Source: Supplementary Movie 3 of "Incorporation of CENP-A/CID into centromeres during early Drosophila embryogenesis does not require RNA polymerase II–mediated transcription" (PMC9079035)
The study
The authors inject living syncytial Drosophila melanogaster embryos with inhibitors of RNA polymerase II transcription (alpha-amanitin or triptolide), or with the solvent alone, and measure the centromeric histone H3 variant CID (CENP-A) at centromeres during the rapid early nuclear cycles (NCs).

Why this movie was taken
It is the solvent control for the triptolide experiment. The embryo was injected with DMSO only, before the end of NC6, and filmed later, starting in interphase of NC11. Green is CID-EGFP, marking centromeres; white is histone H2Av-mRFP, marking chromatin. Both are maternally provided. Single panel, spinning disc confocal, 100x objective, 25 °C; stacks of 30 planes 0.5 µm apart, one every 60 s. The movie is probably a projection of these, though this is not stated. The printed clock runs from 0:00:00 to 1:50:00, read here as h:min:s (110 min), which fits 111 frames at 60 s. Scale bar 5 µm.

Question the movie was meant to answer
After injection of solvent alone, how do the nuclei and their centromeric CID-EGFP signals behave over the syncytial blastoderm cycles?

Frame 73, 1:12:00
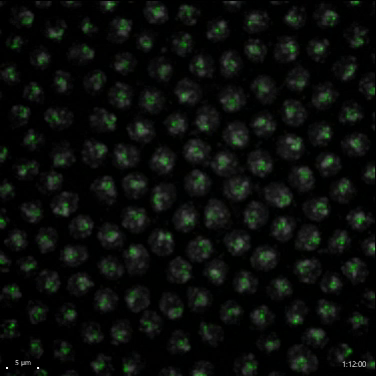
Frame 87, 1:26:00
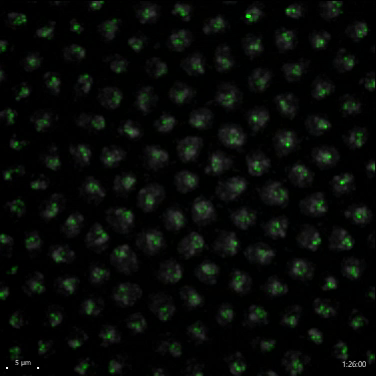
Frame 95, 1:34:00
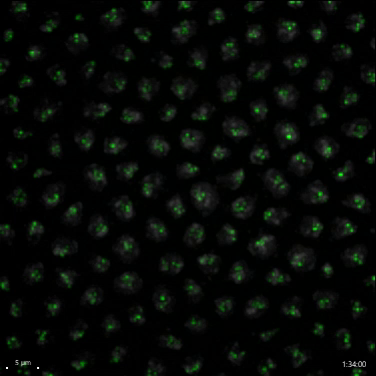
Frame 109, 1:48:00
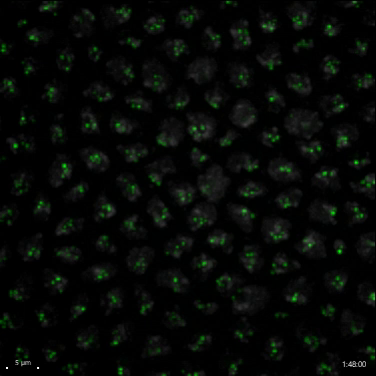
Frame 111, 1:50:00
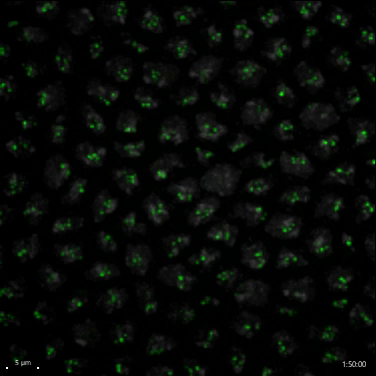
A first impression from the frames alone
Scattered late NC14 nuclei swell and lose almost all focal CID-EGFP within minutes while keeping H2Av. Seen: these nuclei still have distinct CID foci at 1:43. By 1:46-1:48 they are broad (about 5.5-6.5 µm), evenly grained, and almost without foci, while adjacent nuclei keep bright clusters. Patchy H2Av, the likely chromocentre, also evens out. More nuclei join by 1:50, and some regain weak foci. Inference: bleaching or focus drift should affect neighbours too, so the change belongs to individual nuclei. Options are: (a) nuclei sinking, rounding or turning during early gastrulation so centromeres leave the imaged depth; (b) a local pre-mitotic state, since CID also faded before each earlier mitosis, although no H2Av threads form here; (c) chromocentre dispersal with centromeres scattering into dim single spots; (d) real CID redistribution. Similar nuclei in the buffer-injected embryo before its furrow favour (a), but the scattered pattern is not explained. A cell-by-cell change in centromere clustering at this stage would be worth knowing.

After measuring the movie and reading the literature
Centromere spots vanish from view, not from nuclei
Just as fly embryos begin to fold, a few scattered nuclei look wider and seem to lose their centromere spots, but in a companion movie all 8 spot-poor nuclei that could be followed showed bright spots again within five minutes as the tissue sank, so the spots there had moved out of the imaged layer, and probably did in this movie too.

Not testable here: there are no raw z-stacks, and the DMSO movie ends before the outcome, so the cause in that embryo is inferred from another.

The first reader saw a handful of late NC14 nuclei broaden, become evenly grained and lose their CID foci while neighbours kept theirs. This is in the pixels. Six of 85 nuclei followed over frames 97-111 fell below 45% of their starting CID; four of the six clearly swelled. Two earlier windows gave 0 of 111 and 0 of 103, and field-wide CID is flat.

Does CID leave the centromeres, or do centromeres leave the picture? The buffer control supplies the test, because its tissue sinks into the ventral furrow while filmed. At frame 88, 11 of its 88 nuclei were CID-poor. Eight could be followed to frame 93, and all eight regained CID, to 0.8-1.5 times the median; three were lost by the tracker. The three broad, CID-free nuclei most like those in the DMSO movie went from 207-630 to 5537-6296. At frame 94 three small CID-bearing tips hold the same triangular layout, and at frame 95 they are gone. One downward movement therefore displays the middle of the nucleus, then its centromere end, then only the tip. The centromeres had been above the imaged layer all along. Before recovery one nucleus shows a hollow chromatin ring, as a mid-section would.

For the DMSO embryo the look and the stage match, and CID in one nucleus flickers instead of fading steadily. True prophase in NC13 brings smaller, brighter, threaded nuclei, which is not seen here, but an early prophase remains possible at about 12%.

Several measurements do not help my reading. Area gain and CID loss are not correlated across all nuclei. Three of the six nuclei lie where H2Av is dim, so surface curvature does not explain which are affected. Movie 1 has a few CID-poor nuclei earlier in NC14 without swelling. The 15 um stacks should contain the nuclear tips unless focus drifted or fewer planes were shown; the paper cut its measured stacks to 8-12 planes but does not describe the movies.

In the drug-injected embryos, which do not gastrulate, no nucleus both swelled and lost CID (0 of 57, 43 and 46). The paper does not mention the event and its measurements, made earlier, are unaffected. The nearest result is that scattered single cells constrict first in the ventral furrow (PMC8284804). The apparent CID loss is best read as an imaging-depth artefact. That single nuclei ride higher than neighbours may be real; its cause is untested.

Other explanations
1. Early or local prophase of mitosis 14 (about 0.12 for the main movie, 0.02 for Movie 1). For: CID also falls before earlier mitoses and the main movie stops before the outcome. Against: in NC13 prophase CID falls 3366 to 1245 (frames 52-56) while nuclei shrink from 19.6 to 15.9 um2, mean H2Av rises 23 to 32 and threads appear; here area rises, mean H2Av is flat and no threads appear over about 4 min. In Movie 1 8 of 8 regain CID without dividing.
2. Chromocentre dispersal with scattered dim centromeres (about 0.04). Against: full clustered signal returns within minutes in Movie 1; dim dispersal in the main movie cannot be ruled out directly.
3. Real CID loss or redistribution (about 0.02). Against: same recovery.
4. Nuclei sinking or nuclear fallout (about 0.03). Against: sinking nuclei in Movie 1 become small CID-bearing tips, the opposite picture.
5. Bleaching, scaling or whole-field drift (about 0.01). Against: neighbours unchanged.

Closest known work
PMC8284804 (opened, passages) is nearest: the ventral furrow starts with single cells and doublets constricting apically, later forming chains. Same: scattered cells differing from neighbours just before folding. Differs: measures cell apices; nothing on nuclear depth or centromeres in the passages read. Left as new: only that scattered nuclei ride higher than their neighbours at this stage, without a membrane marker to link the two.
PMC7054018 (opened, passages): gastrulation review; nothing on scattered nuclear rise in the passages returned.
PMC9079035 (source, opened): event not mentioned.
PMC9081377, PMC5374399 (abstracts only): lateral ectoderm in mesoderm folding; 3D nuclear tracking to gastrulation; not checked for this event. Apical centromere clustering is established knowledge; a check gave no open paper to cite.

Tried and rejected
Field-wide dimming: flat. Graded link between area gain and CID change over all nuclei: none in the main movie (0.14, p=0.21); in Movie 1 late, -0.30, p=0.017. Per-frame area-CID correlation is positive throughout (0.29-0.60), against a simple bigger-means-less-CID rule. Surface curvature as the reason for which nuclei are affected: my first reading, dropped because three of six lie in dim tiles. Movie 1 mid NC14 already has low-CID tracks without swelling (2 of 74-75; 5 of 74 in frames 65-79), so CID dropping out of view there is not special to gastrulation. Tracker slipped for main nucleus C and Movie 1 nucleus Q; those traces are unused, and Movie 1 was redone with local-drift linking.

